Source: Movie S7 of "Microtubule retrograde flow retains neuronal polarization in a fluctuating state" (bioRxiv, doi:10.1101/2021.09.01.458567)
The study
The authors film cultured mouse hippocampal neurons, label small patches of microtubules with light and follow them in neurites (the cell's projections) at different stages of axon formation.

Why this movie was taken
It covers neurons at the axon transition (longest neurite at least 30 µm and at least 5 µm longer than the next) after one day in culture. Cells express tubulin (TUBB2a) fused to mEos3.2, which a 405 nm laser converts from green to red, and caKIF5C-Cerulean3, a constitutively active kinesin-1 motor domain that marks neurites with axon-like properties by accumulating at their tips. After a title card, three greyscale panels show, left to right, caKIF5C, not photoconverted tubulin and photoconverted tubulin. Small patches were converted in two neurites at 0:00; arrows in the tubulin panels mark these sites. The caption mentions one caKIF5C arrow, but the last frame shows two, matching the tubulin panels. Spinning-disk imaging, every 30 s for about 10 min; clock in min:s. Scale bar length is not stated for this movie.

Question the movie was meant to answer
How do labelled microtubule patches behave over time in neurites with and without caKIF5C accumulation at this stage?

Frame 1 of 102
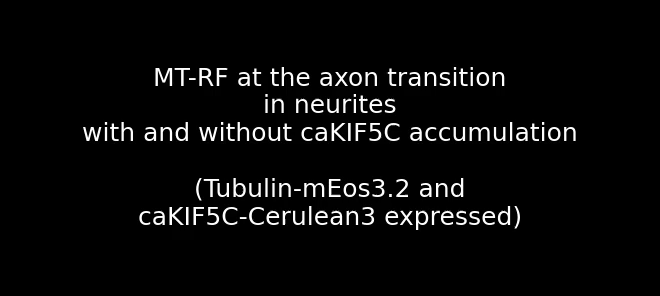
A young hippocampal neuron extends several similar neurites, and one of them outgrows the rest to become the axon. Each neurite contains a bundle of microtubules, polymers of tubulin that stiffen the process and serve as tracks for motors. Kinesin-1 walks toward microtubule plus ends, and in other work its constitutively active motor domain gathers preferentially in the tip of the future axon, often switching between neurites before polarity settles. Here caKIF5C-Cerulean3 should therefore report which neurite has axon-like tracks.

The microtubule array itself can also move. Motors such as dynein or kinesins can slide polymers, and actomyosin or anchoring to the cortex may push or restrain them. Tubulin-mEos3.2 converted in a small patch marks one stretch of lattice. If the patch shifts as a unit, the polymer is being transported; if it fades in place, subunits are probably turning over or unpolymerised tubulin is diffusing away. "MT-RF" on the title card probably stands for microtubule retrograde flow, drift toward the cell body, so the test is whether that drift differs between neurites with and without caKIF5C.

No neuron is shown yet. The card only places the cell at the axon transition, so its polarity and microtubule motion remain to be seen.

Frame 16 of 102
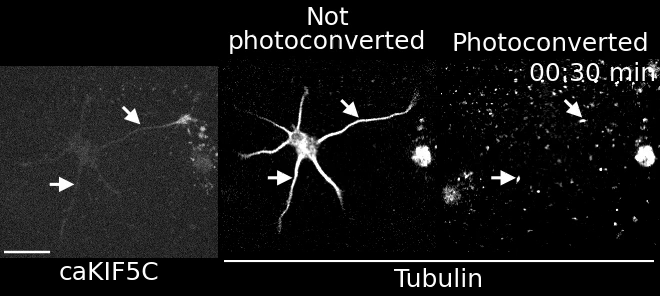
The neuron has begun to break symmetry: of about six neurites leaving its cell body, one is clearly longest, and its tip alone shows strong caKIF5C accumulation, while the other neurites carry only faint signal. The constitutively active motor needs no cargo to walk, so it probably piles up where tracks are mostly plus-end-out and stable enough to favour outward runs over return by diffusion. The longest neurite therefore already has axon-like tracks, though this one time point cannot show whether that polarity is settled.

Tubulin fills every neurite as a continuous bundle, so the shorter ones do not lack microtubules; any difference more likely lies in their orientation, stability or movement. In the longest neurite the bundle thins and frays near the tip, as expected where microtubules splay into a growth cone.

At 0:30, one converted patch marks the lattice midway along the caKIF5C-rich neurite and another marks a shorter neurite without accumulation. Both lie at their arrows, so neither shows clear transport yet. Similar background specks mean only sustained movement along a neurite will count.

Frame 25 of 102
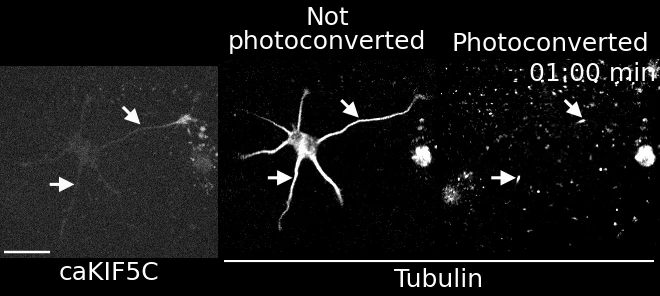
The neuron is rearranging microtubules at the growing end of its longest neurite, while its marked shaft lattice stays essentially put. In 30 s the loose, frayed tubulin beyond the distal bend has gathered into a more distinct bundle that now turns and spreads sideways at its end, away from its earlier heading. Microtubules typically grow several micrometres per minute in other neurons, so polymerisation and shrinkage, together with bending or sweeping by actin flow in the growth cone, could remodel the tip this fast. A small focus change could add to the sharper bundle, but not easily to the new direction.

Both converted patches remain close to their arrows, so the tip changed without an obvious matching shift of the shaft array in either neurite. Slow flow could still be hidden over so short an interval. The caKIF5C image is the same still as at 0:30, so it marks the longest neurite as motor-rich but cannot report whether accumulation follows the turning tip.

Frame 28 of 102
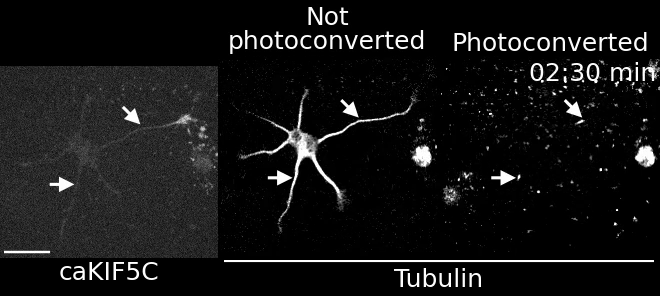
The neuron is still exploring with microtubules at its neurite ends, and this is not confined to the future axon. In the longest neurite, the sideways-turned end seen at 1:00 has shrunk to a small clump by 1:30; by 2:30 the tip tubulin splays faintly along a new heading, so that turn was transient. Over the same 90 s, the thick, unmarked short neurite without clear caKIF5C accumulation changes from a tapered tip to a broad, frayed fan, first putting out side spurs. Probably its growth cone is spreading and microtubules, with some soluble tubulin, are entering it. Dynamic tips are therefore not unique to the caKIF5C-rich neurite.

Beneath this, the shaft arrays have begun to creep toward the cell body in both marked neurites. By 2:30 each converted patch lies about a twentieth of the scale bar nearer the cell body than at 0:30, with its leading and trailing edges both displaced and static specks staying put. Movement of both edges favours transport of polymer over loss of label from one side. The flow is so far about equal with and without caKIF5C accumulation.

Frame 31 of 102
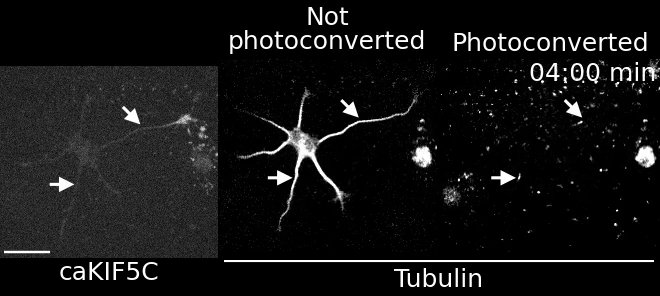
The neuron keeps reshaping its neurite tips while the flow of its marked shaft microtubules slows in both neurites. In the thick, unmarked short neurite, the broad tubulin fan narrows by 3:00 to 3:30, then by 4:00 sends thin spurs out to the sides and ahead. Its growth cone is therefore cycling between gathered and splayed states within about a minute, probably as dynamic microtubules shrink, regrow and are pushed together or released by actin. The marked shorter neurite's tubulin end withdraws by about a fifth of the scale bar at 3:00 and has regrown most of that by 4:00, a similarly reversible excursion. The longest neurite's tip tubulin draws into a thinner strand along its new heading, with no clear net advance.

Both converted patches persist, as expected if much of the label sits in polymer, since free tubulin should diffuse away within seconds. They add little displacement in this interval, and each lies roughly a sixteenth of the scale bar toward the cell body from its start, so the two shafts still cannot be told apart. Both labels are fading, through bleaching and probably subunit turnover.

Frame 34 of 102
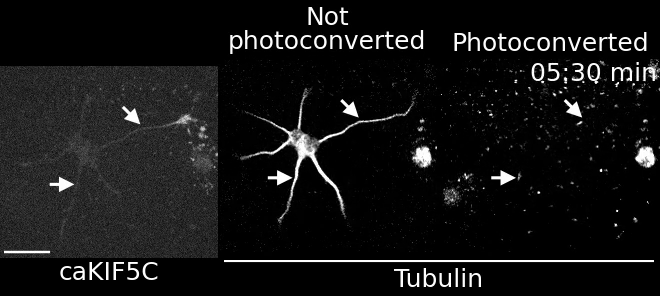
The neuron consolidates one minor neurite and shortens another while its marked shaft microtubules move only slightly. In the thick, unmarked neurite, the spurs seen at 4:00 are largely gone by 4:30, and by 5:30 the tubulin forms a smooth, tapered bundle reaching about where only a thin strand ran before. Its splayed microtubules have probably been gathered, or the stray ones lost, while others grew forward or slid into the tip.

The marked shorter neurite does the opposite: after 4:30 its tubulin end draws back by about a fifth of the scale bar and its wavy distal stretch straightens. Its converted patch advances by no more than a tenth of that distance, so shrinkage or bundle shortening confined to the distal part, perhaps with actomyosin pulling, explains this better than whole-array transport.

Both patches continue to dim gradually. Each now sits about a thirteenth of the scale bar toward the cell body from its 0:30 position, so the caKIF5C-rich shaft has flowed as far as the caKIF5C-poor one.

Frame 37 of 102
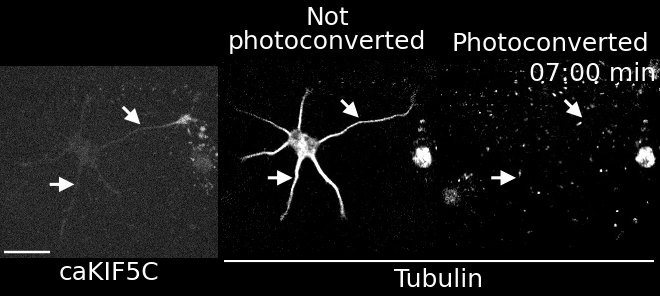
The neuron now speeds up the transport of microtubules toward the cell body in its shorter marked neurite, which lacks caKIF5C. Its converted patch advances in every 30 s interval from 5:30 to 7:00, covering about 0.08 of the scale bar, as much as in the preceding 5 min, and stays a compact streak. Its leading and trailing edges both shift, which favours transport of polymer over subunit exchange, since exchange should fade label in place. Over the same 90 s the patch in the caKIF5C-rich neurite barely moves, although it had kept pace until 5:30. The two shafts therefore diverge here for the first time; firmer anchoring or better balanced motor forces in the motor-rich neurite could explain it, but neither is reported by these labels.

The thick, unmarked neurite loses its faint tapered strand and ends bluntly by 7:00, yet its dense bundle reaches slightly further than at 5:30, so microtubules are probably filling in behind the withdrawn explorers. The longest neurite's tip tubulin loosens again.

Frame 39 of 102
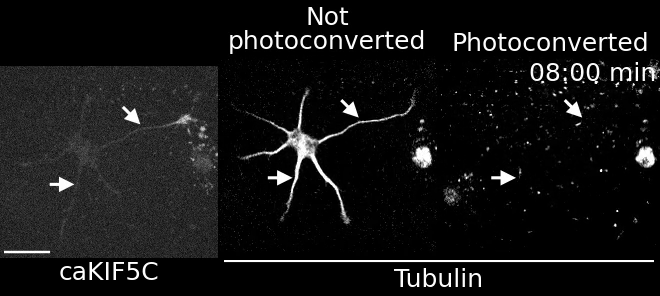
The neuron now carries marked microtubules toward the cell body in both neurites. In the shorter neurite without caKIF5C the patch is almost stationary until 7:30, then advances by 8:00, for a gain of about 0.03 of the scale bar over the minute. It keeps roughly its earlier length, apart from a faint tail on the tip-facing side, so the labelled polymer mostly travels together. The patch in the caKIF5C-rich neurite, nearly still from 5:30 to 7:00, moves by a similar amount and now lies about a ninth of the scale bar from its start. Its lattice is therefore not anchored permanently; flow in both shafts probably comes in bouts that need not coincide.

Tip remodelling continues alongside this: the longest neurite's loosened tubulin gathers again into a curved bundle by 8:00, probably through microtubule regrowth and bundling in the growth cone. The thick, unmarked neurite frays at 7:30, then ends in a small bulge while its dense bundle pushes further out, continuing the lengthening under way since about 4:00.

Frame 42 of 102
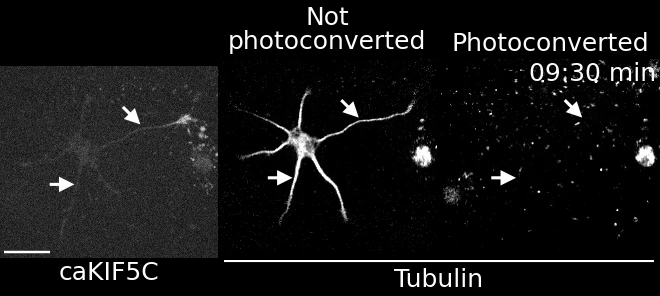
The neuron now moves its two marked shaft arrays at similar, slow rates. The converted patch in the shorter, caKIF5C-poor neurite gains only about 0.02 of the scale bar between 8:00 and 9:30, close to the noise for so dim a label. The patch in the caKIF5C-rich neurite gains at least as much, mostly by 9:00, and lies about an eighth of the scale bar toward the cell body from its start, roughly its own length. Neither displacement is reversed, so this is not elastic stretching that springs back. The motor-rich shaft has flowed less overall, but it has not been stationary.

The tips change more visibly. In the longest neurite, the curved tubulin bundle thins at its far end at 8:30, compacts into a shorter, thicker stub by 9:00, then frays again by 9:30, probably as growth-cone microtubules regroup and regrow. The thick, unmarked neurite loses its end bulge and tapers, while the marked shorter neurite's distal tubulin thins to a strand.

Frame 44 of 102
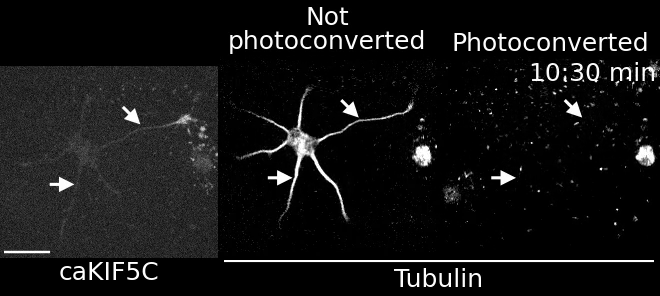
The neuron nearly pauses transport of its marked microtubules in the shorter neurite without caKIF5C. Relative to static specks, the edge of the converted patch nearest the cell body does not advance between 9:30 and 10:30; a slight sample drift in the same direction accounts for most of its apparent movement. The patch is more compact and brighter, probably from slight refocusing, and its displacement is kept, as expected of label that sits in polymer.

The patch in the caKIF5C-rich neurite edges a little further toward the cell body, a step near the noise, and lies about 0.15 of the scale bar from its start, against about 0.2 in the caKIF5C-poor neurite. That lattice therefore flowed too, but less. Firmer anchoring or more balanced motor forces could slow it; this movie cannot distinguish them.

The longest neurite's frayed tip tubulin gathers again, while distal tubulin in the marked shorter neurite thins.

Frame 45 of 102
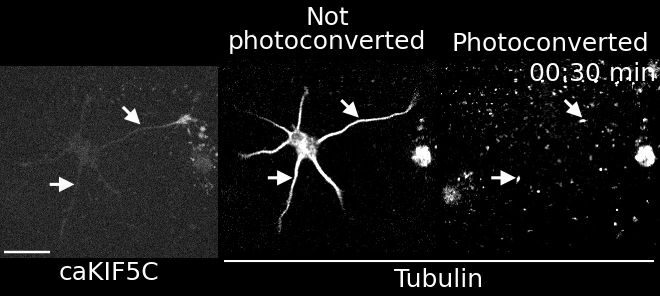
The neuron has not sprung back: the clock has returned to 0:30, so the recording is replaying, and this jump sets the end of the experiment directly beside its start. Over those 10 min, the marked microtubules in the shorter neurite without caKIF5C moved about a fifth of the scale bar toward the cell body, and those in the caKIF5C-rich neurite about two-thirds as far. Both patches travelled more than half their own length and many times further than static specks, so both shafts carried polymer. Both also lost well over half their signal, more than most background specks, so subunit turnover may have accompanied bleaching.

The marked shorter neurite's dense tubulin end also withdrew by about the distance its patch moved, although a faint strand still reaches close to the original tip. Shaft flow may have contributed to that thinning, with local shrinkage. The thick, unmarked neurite instead gained about two-fifths of the scale bar, while the longest showed no clear net advance.

The caKIF5C image is identical at both times, despite the remodelled tips, so it is a single still and cannot show whether motor accumulation persisted.

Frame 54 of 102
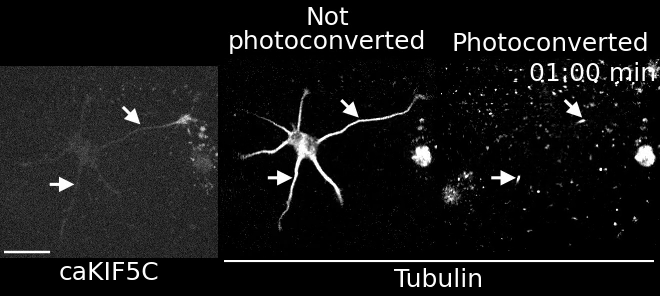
The neuron is shown remodelling its neurite tips faster than it moves its shaft microtubules; this replays 0:30 to 1:00, so it is not a second, independent observation. In the longest neurite, loose distal tubulin again becomes a clearer strand that splays sideways, probably as growth-cone microtubules regrow and are bent or gathered by actin. The thick, unmarked neurite is already changing too: its thin terminal strand gives way to a slightly shorter, fuller end with fine side spurs, so the fanning I placed at 1:00 to 2:30 begins earlier.

The shorter neurite's converted patch stays at its arrow. The caKIF5C-rich neurite's patch looks a little longer toward the cell body, but such a small change in a dim label is not evidence of flow. The contrast between these shafts therefore emerges only over minutes. The caKIF5C image again looks unchanged while the tip beneath it reshapes, supporting the view that it is a still.

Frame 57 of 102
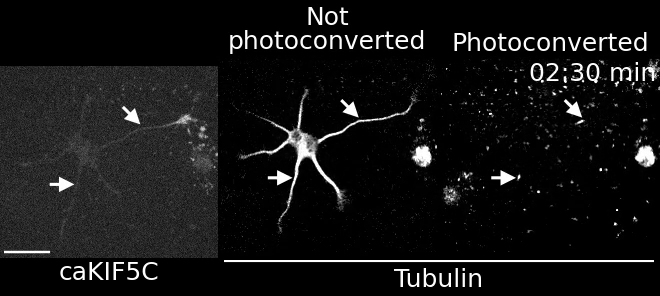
The neuron is loosening microtubules at the end of its thick, unmarked neurite while both marked shaft regions creep slightly toward the cell body. This replay of 1:00 to 2:30 repeats the same data but clarifies the order: spurs appear on one flank by 1:30, on the opposite flank by 2:00, and merge into a frayed fan by 2:30. The dense bundle ends slightly nearer the cell body as the fan forms, yet the tubulin reaches barely further out. The tip is therefore mainly redistributing its microtubules rather than elongating, probably as some unbundle and others polymerise into the spreading growth cone.

In the longest neurite, most of the sideways tubulin is lost within 30 s, too fast for the slow shaft flow. Local depolymerisation or actin-driven bending fits better. Both converted patches shift by about 0.04 of the scale bar over these 90 s, small but well beyond the jitter of static specks. Retrograde flow is thus present in both shafts from early on, at about the same rate whether or not caKIF5C accumulates.

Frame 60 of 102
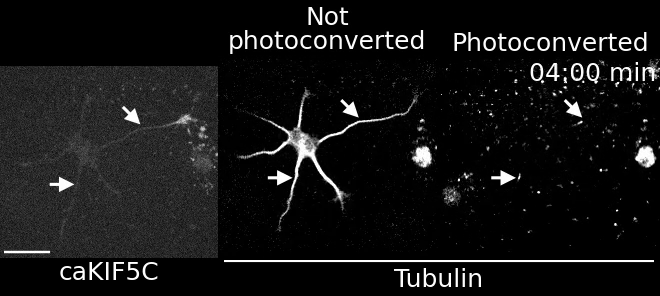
The neuron gathers and then re-splays the microtubules in its thick, unmarked neurite, with little further movement of either marked shaft. In this replay, the fan at 2:30 has collapsed to a tapered bundle by 3:00 and stays narrow at 3:30, then side spurs reappear within 30 s. Rapid collapse and renewed splaying fit dynamic microtubules shrinking, regrowing and being swept by growth-cone actin better than steady elongation. The short neurite leaving the opposite side of the cell body also flares slightly at its tip by 4:00, so such exploration is probably common to several neurites. The marked shorter neurite's tubulin end drops back at 3:00 and has largely regrown by 4:00, while its shaft does not follow, so this excursion is local to the tip.

Both converted patches slow down: each gains only about a hundredth of the scale bar here, after some five times that in the first 2 min. A slight sample drift away from the cell body along the shorter neurite helps to hide its flow. Both patches also dim, which bleaching and subunit turnover could share.

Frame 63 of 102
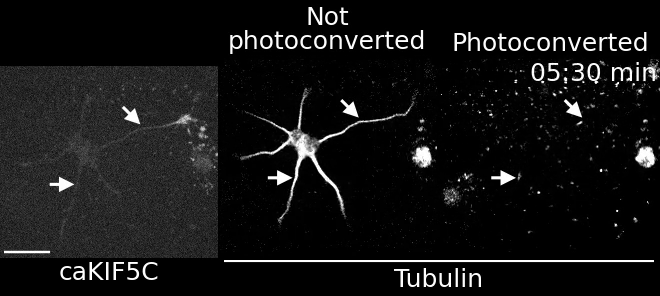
The neuron shortens the end of its marked minor neurite while the shaft microtubules there flow only slowly. In this replay, the distal tubulin holds its length until 4:30, then over the next minute draws back by about a fifth of the scale bar, its waviness straightening and its end finishing blunter. The converted patch, already slightly displaced toward the cell body, gains less than a tenth of that distance meanwhile and becomes fainter. Slow shaft flow thus began before this retraction and cannot account for its size; local depolymerisation or actomyosin pulling on the distal part fits better.

The thick, unmarked neurite consolidates in steps. Its spurs shrink and a thin strand probes ahead by 4:30; that strand pulls back by 5:00 as the dense bundle fills in behind it, leaving a small tubulin remnant on one flank, and a taper extends again by 5:30. Microtubules are probably being bundled there while a few dynamic ones keep exploring. The caKIF5C-rich neurite's patch creeps by a similarly small amount.

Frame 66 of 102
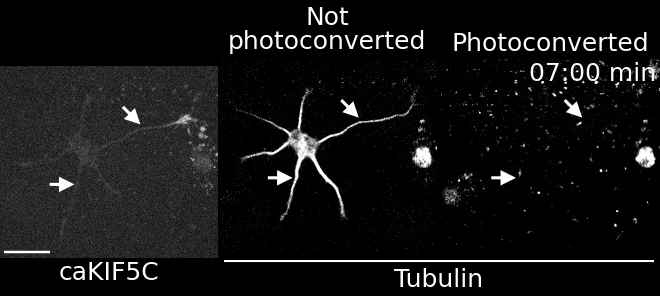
The neuron carries the marked microtubules of its shorter, caKIF5C-poor neurite toward the cell body in their fastest sustained run of the film. In this replay the converted patch is further along at 6:00, again at 6:30 and again at 7:00, at about 0.05 of the scale bar per minute, while nearby background specks stay almost fixed and drift slightly the other way. Sample movement therefore cannot explain it, and the caKIF5C-rich neurite's patch shows no comparable shift. This run makes most of the final difference between the two shafts. Both edges of the patch advance, so polymer moving together, probably driven by motors, cortical pulling or coupling to actin flow, fits better than subunit loss from one side.

That neurite's tubulin end also draws back slightly, by about as much as the patch moves. Shaft flow could contribute, although local shrinkage could match it by chance.

The thick, unmarked neurite keeps a faint taper at 6:00 and loses it by 7:00, but its dense bundle creeps forward, probably as microtubules fill in behind. The longest neurite's tip tubulin loosens late.

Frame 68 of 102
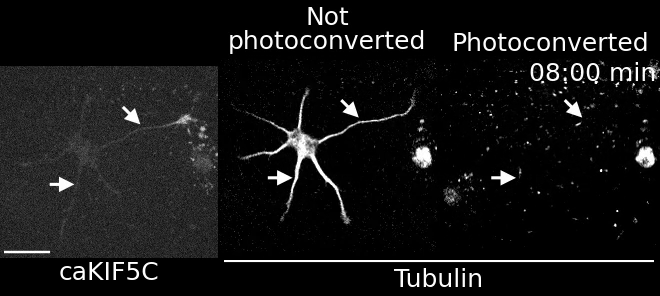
The neuron slows shaft transport in its shorter, caKIF5C-poor neurite while the caKIF5C-rich shaft starts to move again. In this replay the converted patch of the shorter neurite keeps its position from 7:00 to 7:30, then steps forward by 8:00. Its bright body shifts at both edges while a faint tail lingers on the tip-facing side, perhaps from a few polymers left behind or noise. The caKIF5C-rich neurite's patch, nearly still during the previous 90 s, advances by about 0.03 of the scale bar, as far as its counterpart. Neither lattice springs back. Flow in the two neurites therefore need not rise and fall together, which argues for control within each neurite rather than one pull shared by the cell.

In the longest neurite, loose distal tubulin gathers into a continuous curved bundle by 8:00. The thick, unmarked neurite frays, then ends in a small bulge with its dense bundle further out. Both tips are probably regrowing and bundling dynamic microtubules locally.

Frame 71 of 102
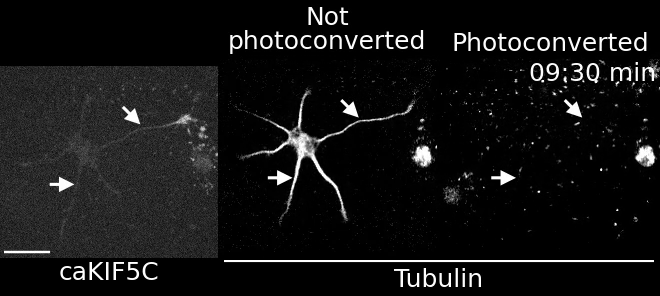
The neuron thins the distal bundle of its marked, caKIF5C-poor neurite while the shaft microtubules behind it advance only slightly. In this replay of 8:00 to 9:30, the dense, wavy tubulin there straightens and gives way near its end to a faint strand by 9:00, but this strand still reaches about as far as before. The neurite is probably losing or bundling microtubules locally rather than having the whole array pulled back, because its converted patch moves by only about 0.02 of the scale bar. The patch in the caKIF5C-rich neurite moves by at least as much, mostly before 9:00. From 7:00 to 9:00 that shaft has its fastest flow since the opening minutes, so caKIF5C accumulation does not mark a halted array.

In the longest neurite, tip tubulin breaks up at its far end by 8:30, fills in as a thick stub by 9:00 and loosens again by 9:30. This reversal within a minute fits dynamic microtubules shrinking and regrowing in the growth cone, faster than the slow flow of the shaft behind them.

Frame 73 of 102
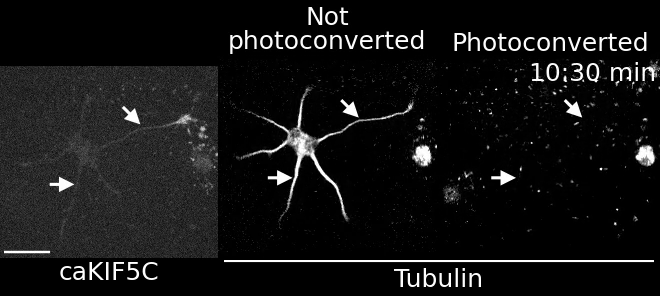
The neuron holds the marked microtubules of its caKIF5C-poor neurite on the cell-body side of their starting point, but barely moves them further in this replay of the last minute. The converted patch becomes shorter and brighter by 10:00 and 10:30, mainly because faint signal on its tip-facing side disappears, while its edge nearest the cell body shifts hardly at all. Slight refocusing could brighten it. A compact label that persists after 10 min still indicates that a good part of it sits in polymer. The caKIF5C-rich neurite's patch makes at most a step near the noise and likewise keeps its earlier displacement toward the cell body.

Tips keep remodelling. The longest neurite's loose tubulin gathers into a hooked bundle by 10:30, the thick, unmarked neurite flares briefly at 10:00 and then tapers, and the marked shorter neurite's distal strand stays thin and faint. Dynamic microtubules are probably regrouping locally, without needing shaft flow.

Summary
This neuron was breaking symmetry: caKIF5C was concentrated at the tip of its longest neurite, suggesting axon-like tracks there, although tubulin filled every neurite. Converted tubulin separated shaft transport from growth at the tips. Relative to static specks, both patches crept toward the cell body from the first minutes, each by about a thirteenth of the scale bar by 5:30. From 5:30 to 7:00 the patch in the caKIF5C-poor neurite ran ahead, while the one in the caKIF5C-rich neurite nearly stopped; from 7:00 to 9:00 both moved again. At 10:30 they lay about 0.22 and 0.15 of the scale bar from their origins. Motors, cortical pulling or coupling to actin flow probably move the array, and firmer anchoring could slow it, but none was tested. Meanwhile tips splayed, gathered and retracted within a minute, probably through microtubule growth and shrinkage with actin-driven rearrangement. The later sequence replays the same recording, so it adds no independent evidence.

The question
The movie answers it partly. Patches flowed toward the cell body in both neurites, about two-thirds as far in the caKIF5C-rich one. Comparing 0:30 (frame 16) with 10:30 (frame 44) shows the net difference; frames 34 to 37, repeated in 63 to 66, show most of its development. In both patches the leading and trailing edges moved, while static specks shifted far less, so polymer transport fits better than one-sided loss. Flow is thus slower, not absent, with caKIF5C accumulation; in the study's Movie S3 a patch in an established axon stays almost in place while one in a minor neurite moves. In other work on hippocampal neurons, kinesin-1 was retained in neurites without retrograde flow and left as flow occurred (PMC9635826). However, this is one cell with one patch per neurite, and caKIF5C is a single still, so the movie cannot show whether accumulation changed with flow, or whether one causes the other.

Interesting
1. Flow came unevenly and not in step: the two shafts moved alike until 5:30, then only the caKIF5C-poor one moved until 7:00. Control within each neurite, such as local anchoring or motor bouts, could explain this. Confidence is high for the 5:30 to 7:00 difference, low for a rhythm, because single steps are near the noise. Several brighter patches per neurite imaged every few seconds, with live caKIF5C, would test it.

2. The marked caKIF5C-poor neurite's tubulin end withdrew and regrew around 3:00 to 4:30, then withdrew again by 5:30, each time without a matching shift of its patch. Tip length may depend mainly on local growth and shrinkage. Confidence is high for the withdrawals, moderate for the separation. EB3 imaging with local myosin II inhibition would test it.

3. The thick, unmarked, caKIF5C-poor neurite lengthened by about two-fifths of the scale bar, mostly between 4:00 and 8:00, while the caKIF5C-rich longest neurite showed no clear net advance. Motor accumulation may therefore not predict growth over minutes. Confidence is high for the lengthening, low for this interpretation, since its shaft flow was not marked. Patches in every neurite, followed for hours, could test it.

